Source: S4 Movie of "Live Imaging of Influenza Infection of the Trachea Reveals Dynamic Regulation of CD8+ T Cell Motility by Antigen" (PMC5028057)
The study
The authors set up the trachea of living, anaesthetised, ventilated mice as a site for intravital multiphoton microscopy, and measure how CD8+ T cells move there on different days of an influenza infection.

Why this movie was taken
It is the day 8 example in a series filmed on separate mice between days 5 and 14 after infection. C57BL/6 mice received GFP-expressing OT-I CD8+ T cells, which recognise the OVA peptide SIINFEKL, and were then infected intranasally with influenza X31-OVA-I, which carries that peptide. No blocking treatment is mentioned for this movie. Green: the transferred T cells. Grey-white: most likely second harmonic signal from the outer collagen of the trachea, as in the related movies. One panel, a 3D volume in a box, seen from inside the trachea looking through the wall. Scale bar 100 µm. A clock at the lower right is partly cut off; the frame interval is not stated.

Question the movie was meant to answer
How do the CD8+ T cells move in the infected trachea on day 8: how fast, how far, and how continuously?

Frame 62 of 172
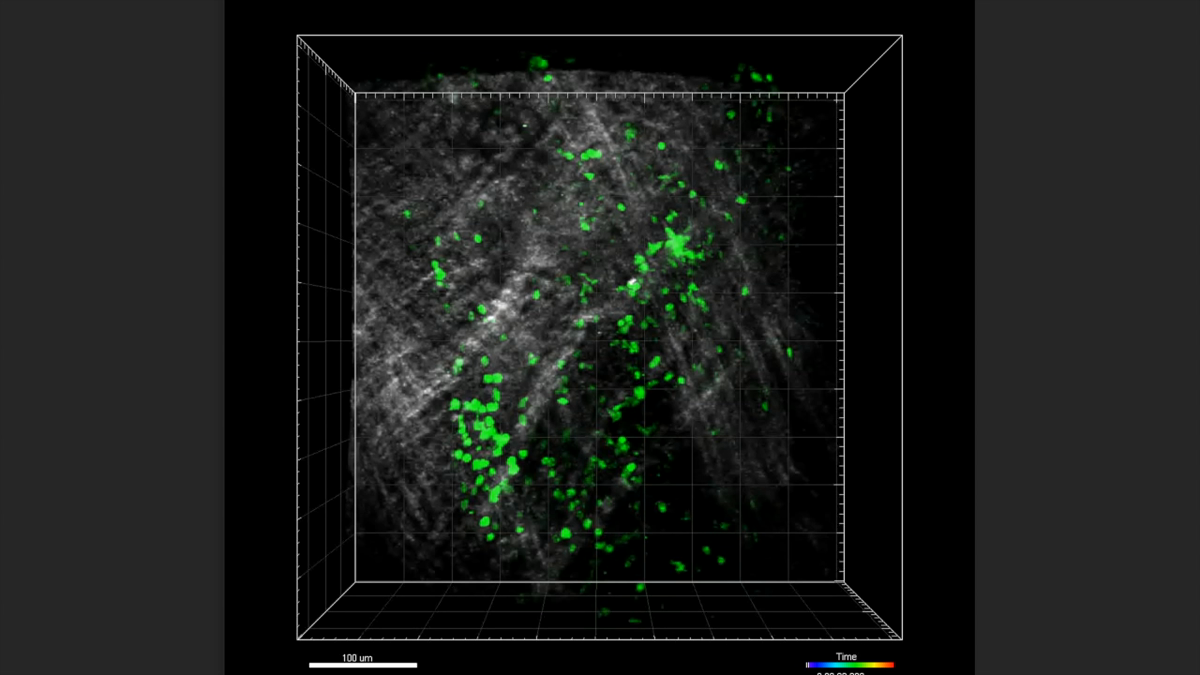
The wall of a living mouse trachea is being filmed on day 8 of influenza infection, when effector CD8+ T cells search it for infected cells. Influenza replicates mainly in the airway epithelium. From other work, OT-I cells are primed in draining lymph nodes, multiply, and enter the airway from blood; their receptor recognises SIINFEKL on the MHC class I molecule H-2Kb, and contact can trigger killing and cytokine release. Because each cell must touch its target, its speed, pauses and turns set how much tissue it surveys, which is what this movie tests.

The transferred cells have already arrived in force: well over a hundred GFP-positive bodies, many about 10 µm across, occupy the wall. They are unevenly spread, with a dense group beside a collagen band, a tight star-shaped cluster elsewhere, and single cells between. Clustering could mark local antigen, chemokine or sites of entry from vessels, but neither virus nor vessels are labelled. Many cells are rounded, while others are elongated or irregular, as crawling T cells often are; shape alone cannot show who is moving. Collagen, probably seen by second harmonic signal, forms oriented bundles that might guide or obstruct them. Where it looks dark, cells are still present, so the gap is not empty tissue.

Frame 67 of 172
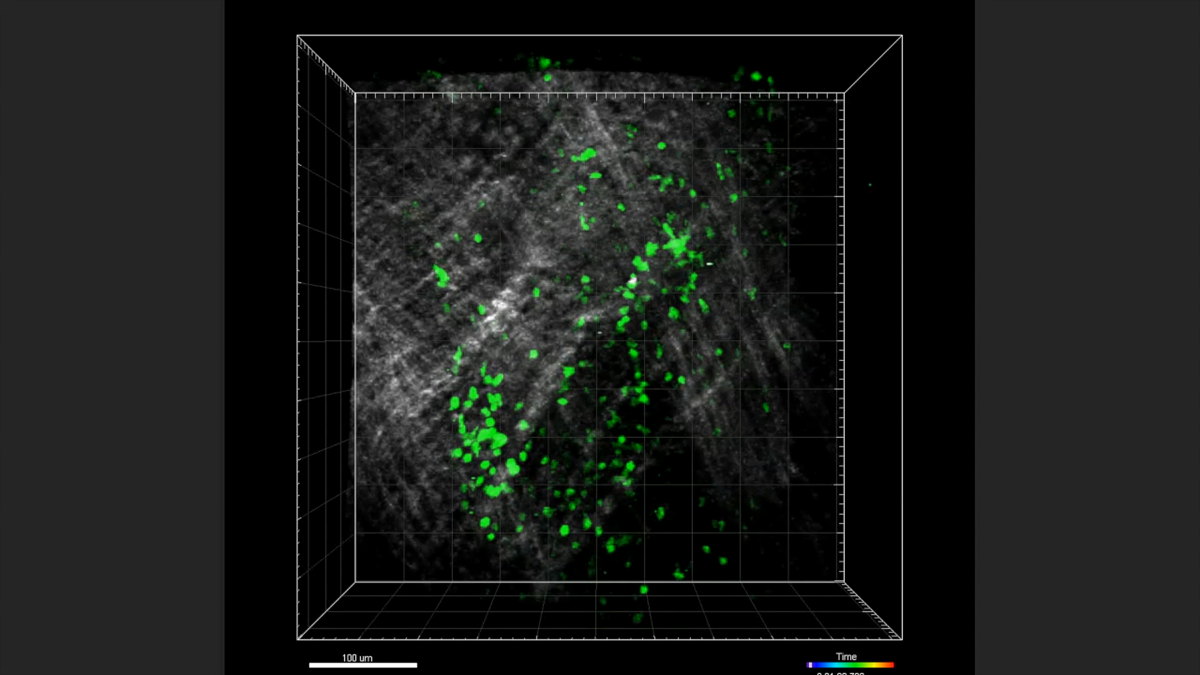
The T cells are behaving as a mixed population: many hold their ground while others crawl or change shape. The partly cut-off clock suggests a little over a minute has passed. In the dense group beside the collagen, most recognisable cells stay within about a cell width, yet several are reshaped and some contacts among them have changed. Cells at its upper edge have gone from rounded to elongated, as happens when actin pushes out a leading edge, although no clear advance has followed yet. The star-shaped cluster also persists.

Among the scattered cells, one irregular cell has become compact, and one isolated cell has nearly faded, perhaps by moving in depth. The collagen stays nearly in register, so tissue drift alone cannot explain these differing changes.

The persistent cells may be held by antigen, adhesion or confinement. Without labelled targets, pausing cannot be equated with killing, and two time points cannot show whether a stationary cell wandered and returned.

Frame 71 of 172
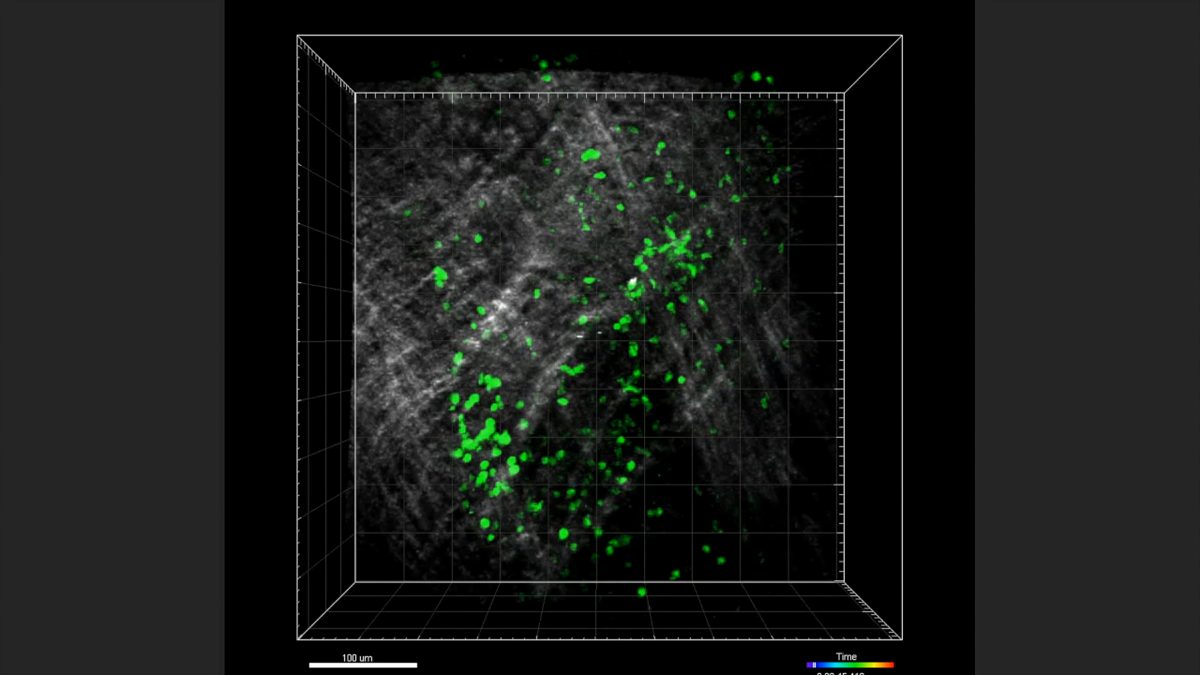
The T cells are travelling as well as reshaping. In this step of about 83 s, roughly a third of those that can be paired shift by more than 5 µm, although the typical cell shifts only about 2 µm. The star-shaped cluster has loosened: its solid centre now resolves into several thin, elongated cells with gaps between them, as if members are crawling over or away from one another. No cell can be followed far from it, so this may be rearrangement rather than dispersal.

Movement depends on place. In the dense group most cells hold position, but a joined pair at its lower edge has separated by roughly a cell width. A cell at the upper edge that had stretched out is rounded again in place, so that protrusion probably retracted. In the dark gap the pattern of cells changes much faster, and only about two fifths of the area they cover is shared between the two moments, so cells there are crawling, reshaping or changing depth. One beside the collagen has lengthened into a lobed body while its close neighbour stayed put.

Such differences, over steady collagen, favour local control by adhesion, antigen or crowding, though none is labelled.

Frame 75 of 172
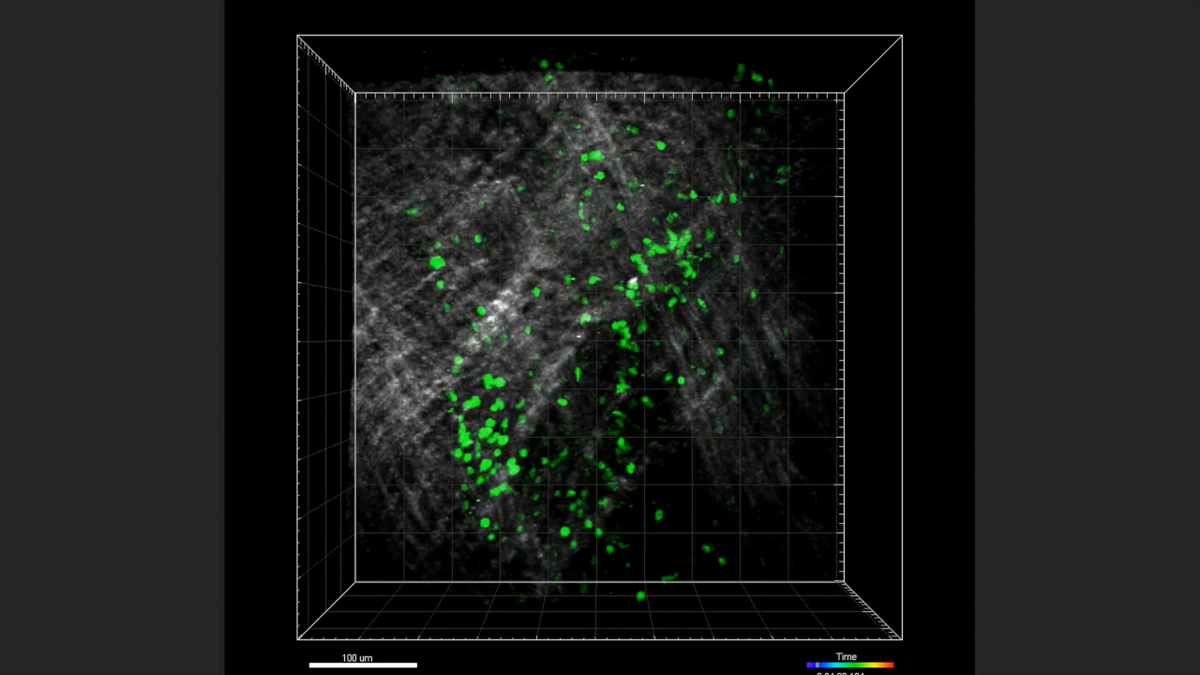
The T cells are mainly rearranging contacts with one another, while the groups they form stay where they are. In the dense group, a merged mass has resolved into several rounder, separate bodies, each still within about a cell width. On the collagen-rich side, a two-lobed body has become a compact, spiky cell with a second body about 20 µm away, most simply two touching cells parting.

The opposite happens at the upper end of the dark gap, where separate cells now form a nearly continuous string. They may be crawling along a shared path, though identities are uncertain between these frames. The lobed cell beside the gap is now small and slender, so that extension did not persist, or part of it was a second cell that left.

The star-shaped cluster looks blockier again, favouring rearrangement over dispersal. Brief contacts within lasting clusters would fit local retention with restless crawling, but antigen, chemokine and crowding remain indistinguishable here.

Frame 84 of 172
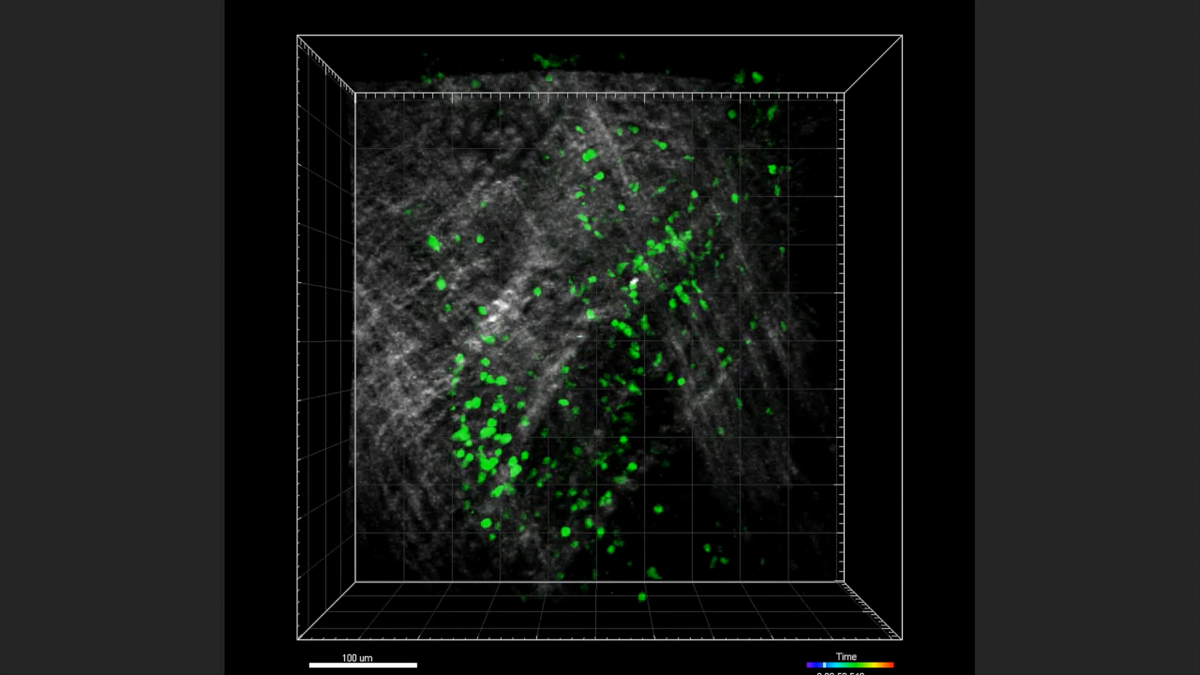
One followed T cell now shows directed travel, while many others stay within a few micrometres. On the collagen-rich side, the compact, spiky cell elongates and shifts steadily in one direction by about 18 µm in 2 min 45 s, or 6–7 µm per minute, while its neighbour barely moves. This fits polarised, actin-driven crawling, although the long intermediate shape could include a touching cell.

The star-shaped cluster has opened out: its core is smaller and joined to a loose line of cells, with several elongated cells beside it lying roughly parallel to the collagen fibres. This weakens the earlier preference for rearrangement without dispersal, though individual tracks out of the core remain uncertain. Fibres may be guiding these cells, or both may follow the same tissue planes.

At the top of the dark gap, the string has broken into smaller groups, and cells across the gap change place more than those elsewhere. The dense group still holds its ground, with contacts forming and parting inside it, so local retention and roaming coexist in the same wall.

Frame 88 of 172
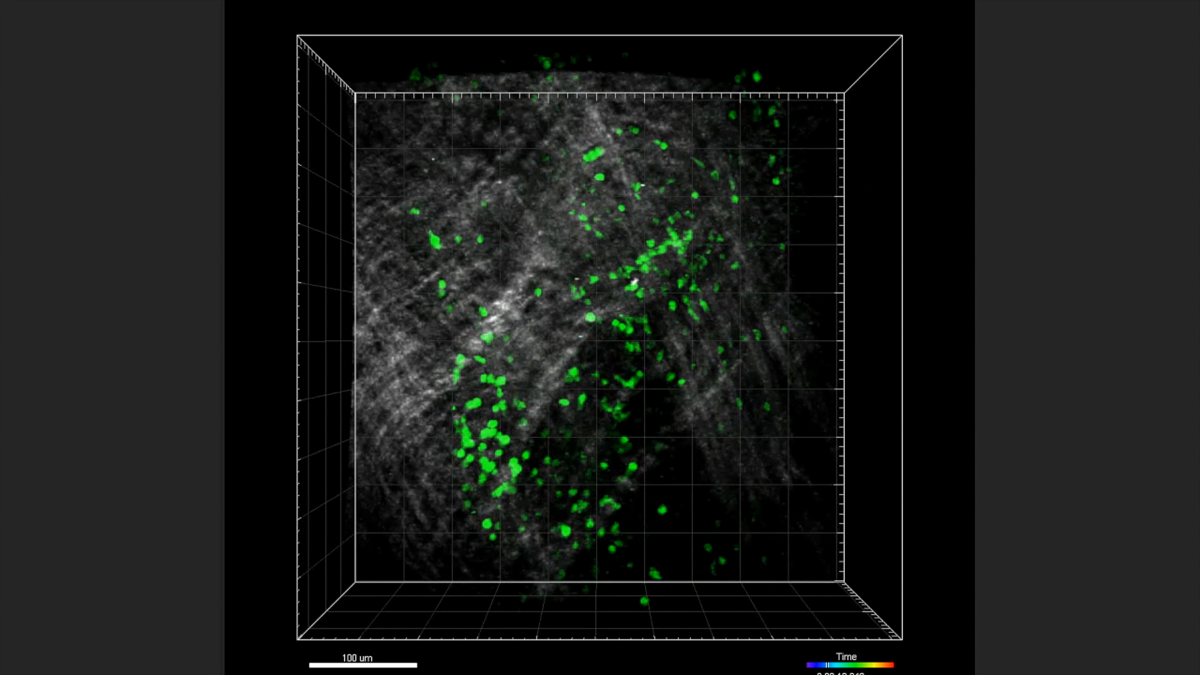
The T cells are shifting between holding, reshaping and regrouping. On the collagen-rich side, where one cell had just travelled about 17 µm, both bright cells now stay in place: one is stretched and pointed, and the other has gained a small lobe or a touching neighbour. Crawling here therefore looks intermittent, and the elongated shape still does not guarantee travel.

The loose line leading to the star-shaped cluster has become more continuous, so cells there are probably drawing together rather than steadily dispersing. In the dark gap, two bodies have appeared beside a cell that did not move, and separate cells farther in have joined into a bent group. They probably crawled in from nearby or from another depth, though their paths cannot be traced.

A row of three cells at the top of the gap barely shifts, and the dense group stays put, so these changes are local. Antigen contact, adhesion or crowding could each hold such cells.

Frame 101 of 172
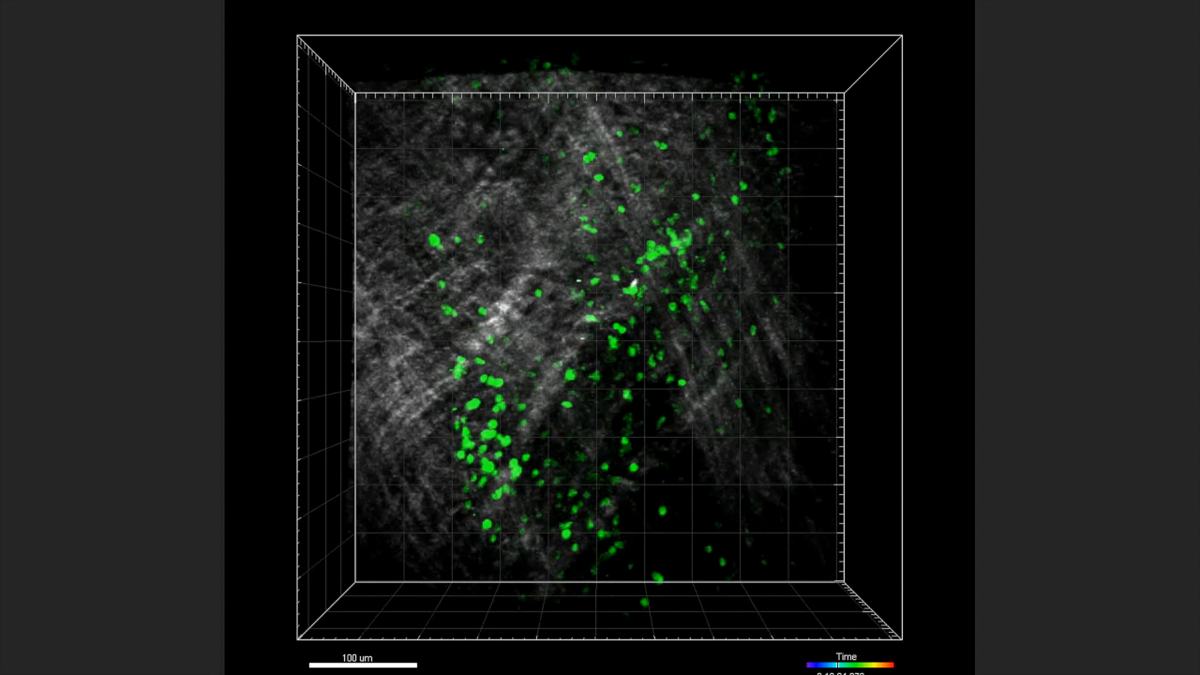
The T cells are consolidating in one place and separating in another, while the dense group beside the collagen keeps nearly the same arrangement. At the star-shaped cluster, the loose line shortens and thickens, ending as a compact clump touching the old core. This supports drawing together rather than dispersal, although merged cells cannot be tracked singly. Farther into the dark gap, the bent group loosens early and then leaves only separate bodies, so that association was brief.

On the collagen-rich side, the lobed bright cell becomes separate bodies early on: one holds its place while another appears about 25 µm away and then hardly moves. The lobe was therefore more likely a touching neighbour that crawled off and paused, though a new arrival is possible. The pointed cell rounds up in place, and a dimmer neighbour fades away, perhaps by moving in depth.

Opposite outcomes so close together suggest local cues, such as chemokine, antigen or adhesion, none of which is labelled.

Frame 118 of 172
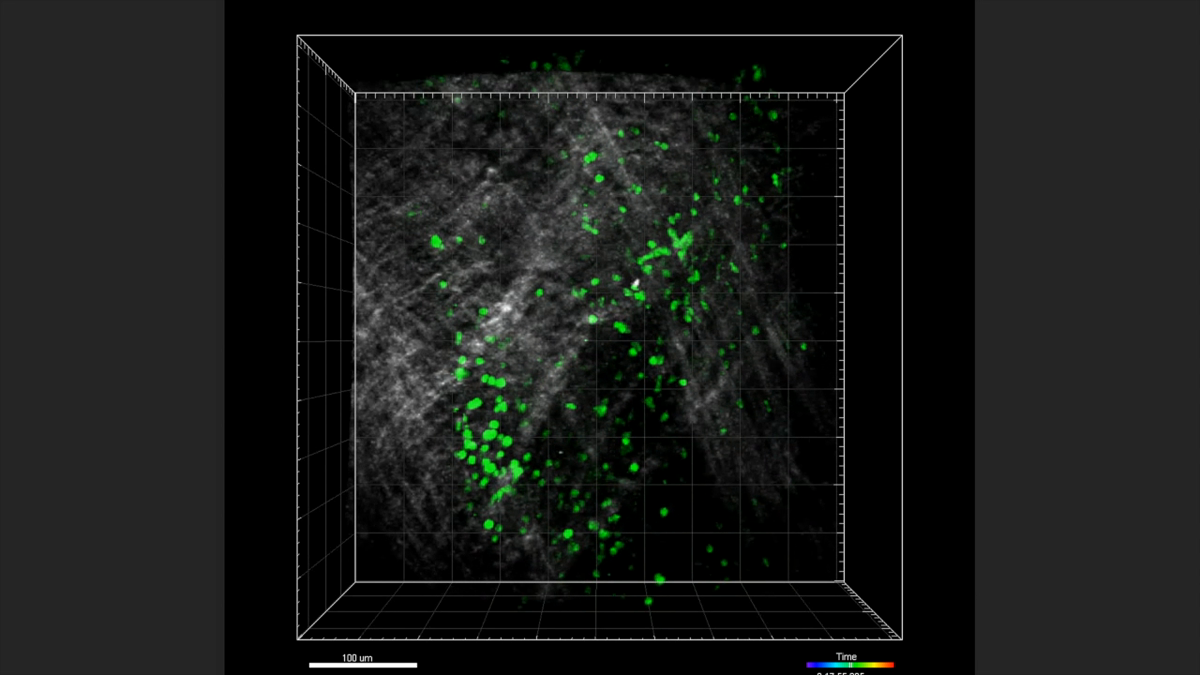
The T cells at the star-shaped cluster reverse their recent gathering: the compact clump against its core stretches out early on and then stays as a narrow arm, roughly 30 µm long, ending only about 3 µm short of the core. Whether thin, dim processes still join them cannot be resolved. The earlier "consolidation" was therefore temporary. The arm probably contains several cells in line, perhaps on a shared path, though their boundaries are lost. Below it, other cells merge into a small mass and then part again.

At the edge of the dark gap, one body appears to elongate and advance in steps for about 40 µm away from the collagen. This takes 5.5 min, so it averages 7–8 µm per minute. If it is one cell throughout, it is the longest run followed so far, showing that tissue next to the dense group permits migration.

The dense group keeps its overall arrangement while a mass at its upper edge breaks into smaller bodies. Over the collagen, one cell fades as its neighbour holds position, perhaps by moving in depth. Persistent grouping thus coexists with local mobility; whether antigen or adhesion holds the others remains unknown.

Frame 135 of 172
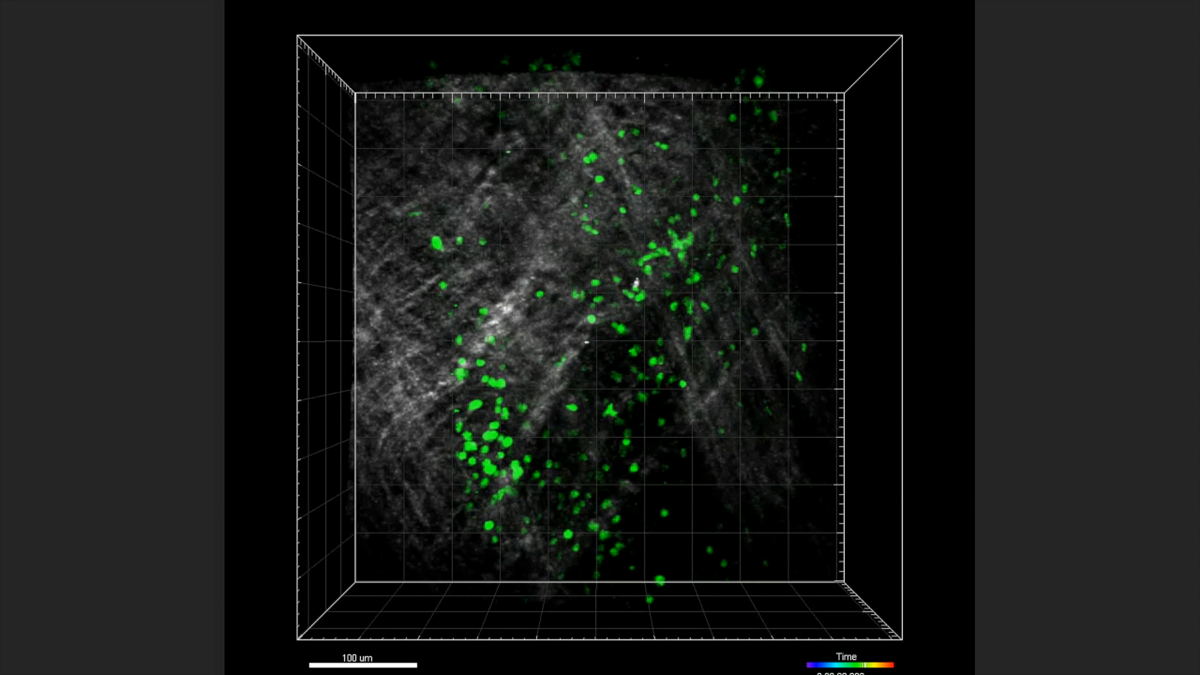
The T cells are settling: in each step fewer than one in ten of those that can be paired shifts by more than 5 µm, and the dense group keeps nearly the same arrangement. The star-shaped cluster's arm stays bent and in place, a few micrometres from the core, and has now lasted longer than the clump that preceded it. That could reflect a shared path or sustained adhesion.

Two cells are clear exceptions. Within the dark gap, the body that had been advancing from the collagen goes on about 14 µm in the first 83 s, then stops almost completely. It later edges back about 12 µm and becomes bright and spiky, as if a migrating cell had stopped to probe its surroundings, though a neighbour joining it could look the same. Among the fibres on the far side of the gap, a slender cell appears early beside a fainter, stationary one. It then moves about 24 µm roughly parallel to the fibres, near 6 µm per minute. Where it came from is not seen.

Running and stopping so close to cells that hold again points to local control, whose cause remains unlabelled: antigen, chemokine, adhesion and confinement all remain possible.

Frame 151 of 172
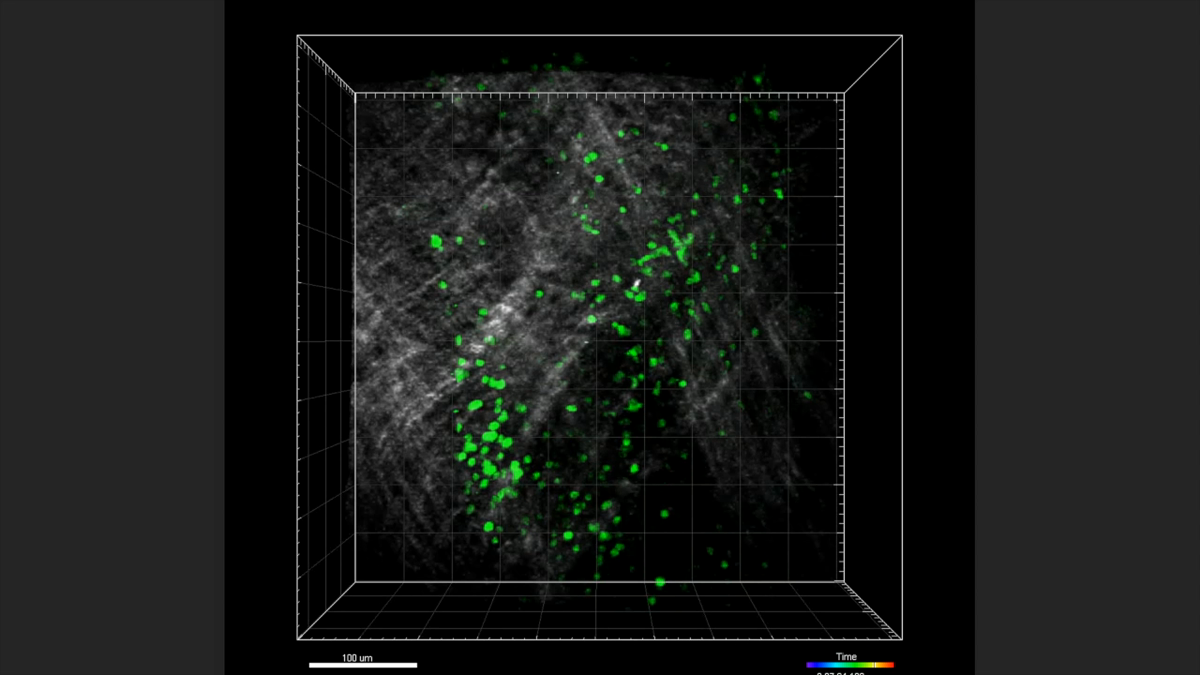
Most of the T cells go on holding their places, with only about one in twenty of those paired shifting by more than 5 µm per step, but two moving cells complete short journeys. The slender cell among the far fibres continues roughly 20 µm along them early on, then stays put and rounds up. Joined to its earlier stretch, this is a run of about 40 µm in 7 min, at about 6 µm per minute. It modestly supports crawling along fibres, or along a tissue plane beside them, in one sustained run that ends in a stop.

The spiky cell inside the gap stretches into a branched body and then gathers about 20 µm further across. The likeliest cause is actin-driven protrusions being converted into movement after a pause, although a merging neighbour could exaggerate the distance.

At the star-shaped cluster, the spoked core and the bent arm hardly change. The dense group and the bright cell over the collagen barely move either. The tissue therefore still permits migration at several micrometres per minute, while local, unlabelled factors probably retain most cells.

